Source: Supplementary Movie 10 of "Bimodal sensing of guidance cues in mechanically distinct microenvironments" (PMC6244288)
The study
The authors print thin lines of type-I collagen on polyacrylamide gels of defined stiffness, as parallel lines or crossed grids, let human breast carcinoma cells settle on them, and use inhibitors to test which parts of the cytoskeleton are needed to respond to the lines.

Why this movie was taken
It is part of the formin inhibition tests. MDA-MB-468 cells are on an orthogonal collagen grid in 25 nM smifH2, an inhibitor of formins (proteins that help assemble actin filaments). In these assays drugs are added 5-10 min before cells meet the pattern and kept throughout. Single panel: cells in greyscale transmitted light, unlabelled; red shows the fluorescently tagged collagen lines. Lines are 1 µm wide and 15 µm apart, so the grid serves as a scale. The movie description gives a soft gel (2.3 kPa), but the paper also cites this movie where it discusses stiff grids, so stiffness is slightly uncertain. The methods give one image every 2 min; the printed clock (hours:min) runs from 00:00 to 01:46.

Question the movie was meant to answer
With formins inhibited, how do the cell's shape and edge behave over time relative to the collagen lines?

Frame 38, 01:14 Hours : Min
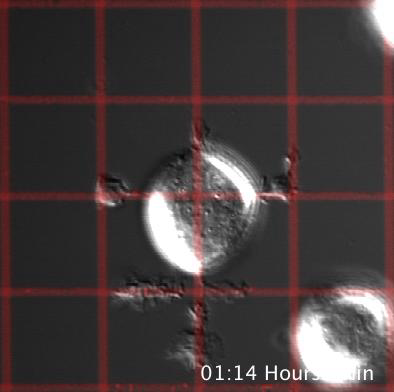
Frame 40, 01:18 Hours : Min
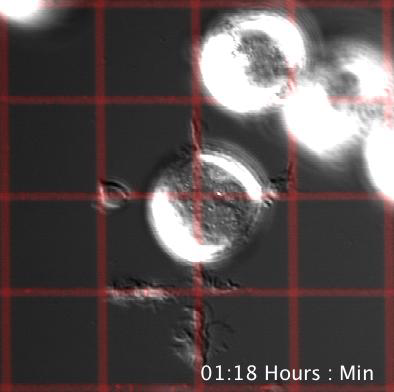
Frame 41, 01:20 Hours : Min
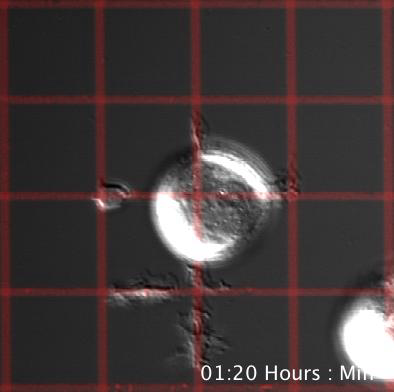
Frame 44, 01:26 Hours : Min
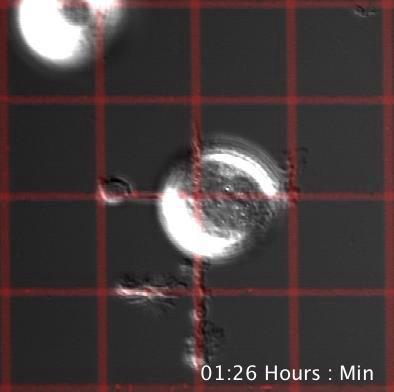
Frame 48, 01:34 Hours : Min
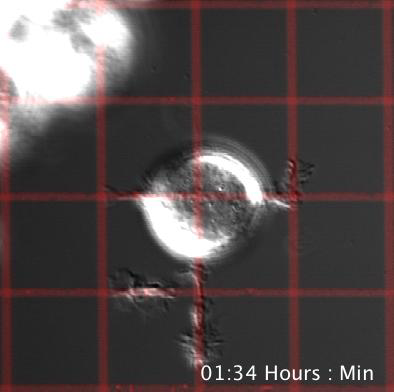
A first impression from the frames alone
Twice, the body moves toward the arm that is failing. Seen: in the first event the tip's side branches collapse, the tip leaves its crossing and the body slides 4-5 µm toward that arm. In the second, the terminal lobe rounds up and moves inward while the body moves about 2 µm toward it. In a simple tug-of-war, losing one grip should send the body the other way. Inference: end collapse may accompany active shortening of the whole arm, pulling tip and body together before the remaining grip fails. Recoil of the other arms, or reabsorption of arm material, could give the same result. The earlier notes describe each event but not the shared sequence.

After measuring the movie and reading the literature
Body sway, not a pull toward failing arms
In one cancer cell held by four thin arms, the body twice moved toward an arm that was collapsing, but only one of the two moves was closely tied to the arm's collapse and it undid a large earlier stretch, while in two other cells the body moved away in all three measured events where an end let go.

The tests that would settle the mechanism (traction, myosin imaging, laser cutting) could not be run on this unlabelled movie, and the one repeat in the same drug went the other way.

The first reader proposed that when one of this cell's arms fails, the body moves toward it, perhaps because the arm shortens before letting go. Both movements are there (2 of 2 events, one cell), but they do not form one pattern.

In the first event the top arm's side branches shrink from 16 to 9 µm over frames 33-35 while the body is nearly still. Then tip and body close on each other: the body moves 5-6 µm up in about 6 min and the tip about 4 µm down. The missing context is that over frames 26-33 the body had been carried 5-8 µm away from this arm and had spread over the bottom crossing. The move is a return from that stretch, made as the body left the bottom crossing. Recoil, contraction of that arm and re-centring by the other arms all fit. I favour release of a stretched configuration; that cause is inferred.

In the second event the left lobe rounds up, runs in along a thin tether and merges with the body by frame 48. The body moves about 2 µm toward it. But it moves away from this arm by 2-3 µm while the lobe rounds, and away again by nearly 3 µm afterwards. The taper's tip stays put until about frame 51, so the far grip had not failed. Sideways position sways throughout on a roughly 34 min rhythm, about three cycles. Against that reading, leftward moves this fast occur in only one other episode, so a local pull is not excluded.

Outside event 1, inward tip motion and body motion toward the arm are weakly or negatively related. This test is weak: including event 1 gives at most 0.29.

Elsewhere, 3 of 3 measured end losses send the body away: one in Movie 11, same drug, by about 2 µm, and two in Movie 8, Arp2/3 inhibited on single lines, by 5.6 and 6.9 µm. A shortening arm in Movie 11 left the body still. These few, partly different cases show only that the claimed behaviour is not general.

The source describes oscillating, low-traction arms; I found no analysis of body motion at arm failure in the parts read. The nearest paper opened shows stretch, grip failure and body recoil. What is left as new is the direction and order in one ambiguous event.

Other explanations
1. Active shortening of the failing arm pulls tip and body together (about 25% for event 1, 15% for event 2). For: in event 1 the arm shortened from both ends, about 10 µm in total, over several minutes. Against: no such relation in the same arm before event 1; the source calls this drug state low-traction or non-contractile, though contractility was not measured in this cell. 
2. Release at the bottom crossing lets the other arms re-centre the body (about 15% for event 1; overlaps the best explanation). For: the body leaves that crossing at f36-38. Against: top branch loss starts first, and the bottom arm and tips remain. 
3. Arm material reabsorbed into the body moves the centroid (about 5% for event 1, 20% for event 2). For: the lobe merges at f48. Against: interior texture tracking also shows both moves. 
4. Stage drift or overlay artefact (under 3%). Against: the left taper tip stays put while the body moves. 
5. Loss of grip with recoil to the other side: not event 1, but fits 3 of 3 measured end losses in Movies 11 and 8.

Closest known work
Nearest: PMC6414652 (opened by passages): stored tension, adhesion failure, sudden body translocation; it also cites retraction-induced movement in chick fibroblasts, with elastic recoil of the body on trailing-edge detachment. Same: tension stored, grip fails, body moves; Movies 8 and 11 match its direction. Different: contractile cells in deformable fibre matrices; event 1 here moved toward the arm whose far tip yielded. What is left as new: the direction and the branch-loss-first order in that one event. 
PMC6244288 (source; passages read): same movie, cyclic advance and retraction of protrusions; does not measure body direction on arm loss. 
PMC7265309 (opened by passages): competing protrusions in dendritic cells are withdrawn by microtubule loss and local actomyosin contraction. Same: one of several arms is actively withdrawn. Different: leukocytes in mazes, mechanism imaged, no test found of body motion toward the withdrawn arm.

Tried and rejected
Circle-template tracker: unstable, dropped. Mask tracking in Movie 8 lost the cell; first NCC there hit its search limit at both jumps and was repeated with a larger window (match scores 0.73 and 0.83). Automatic tip tracing in Movie 8: noisy, only gross edges used; the top body edge moved 8-11 µm and the lower edge 2-2.5 µm at the jumps, so they are not a plain stage shift. Arm area as a failure signal: not used, because the body covers the arm. Four literature searches found no report of a body moving toward a failing arm; several returned off-topic hits, so this absence is weak.

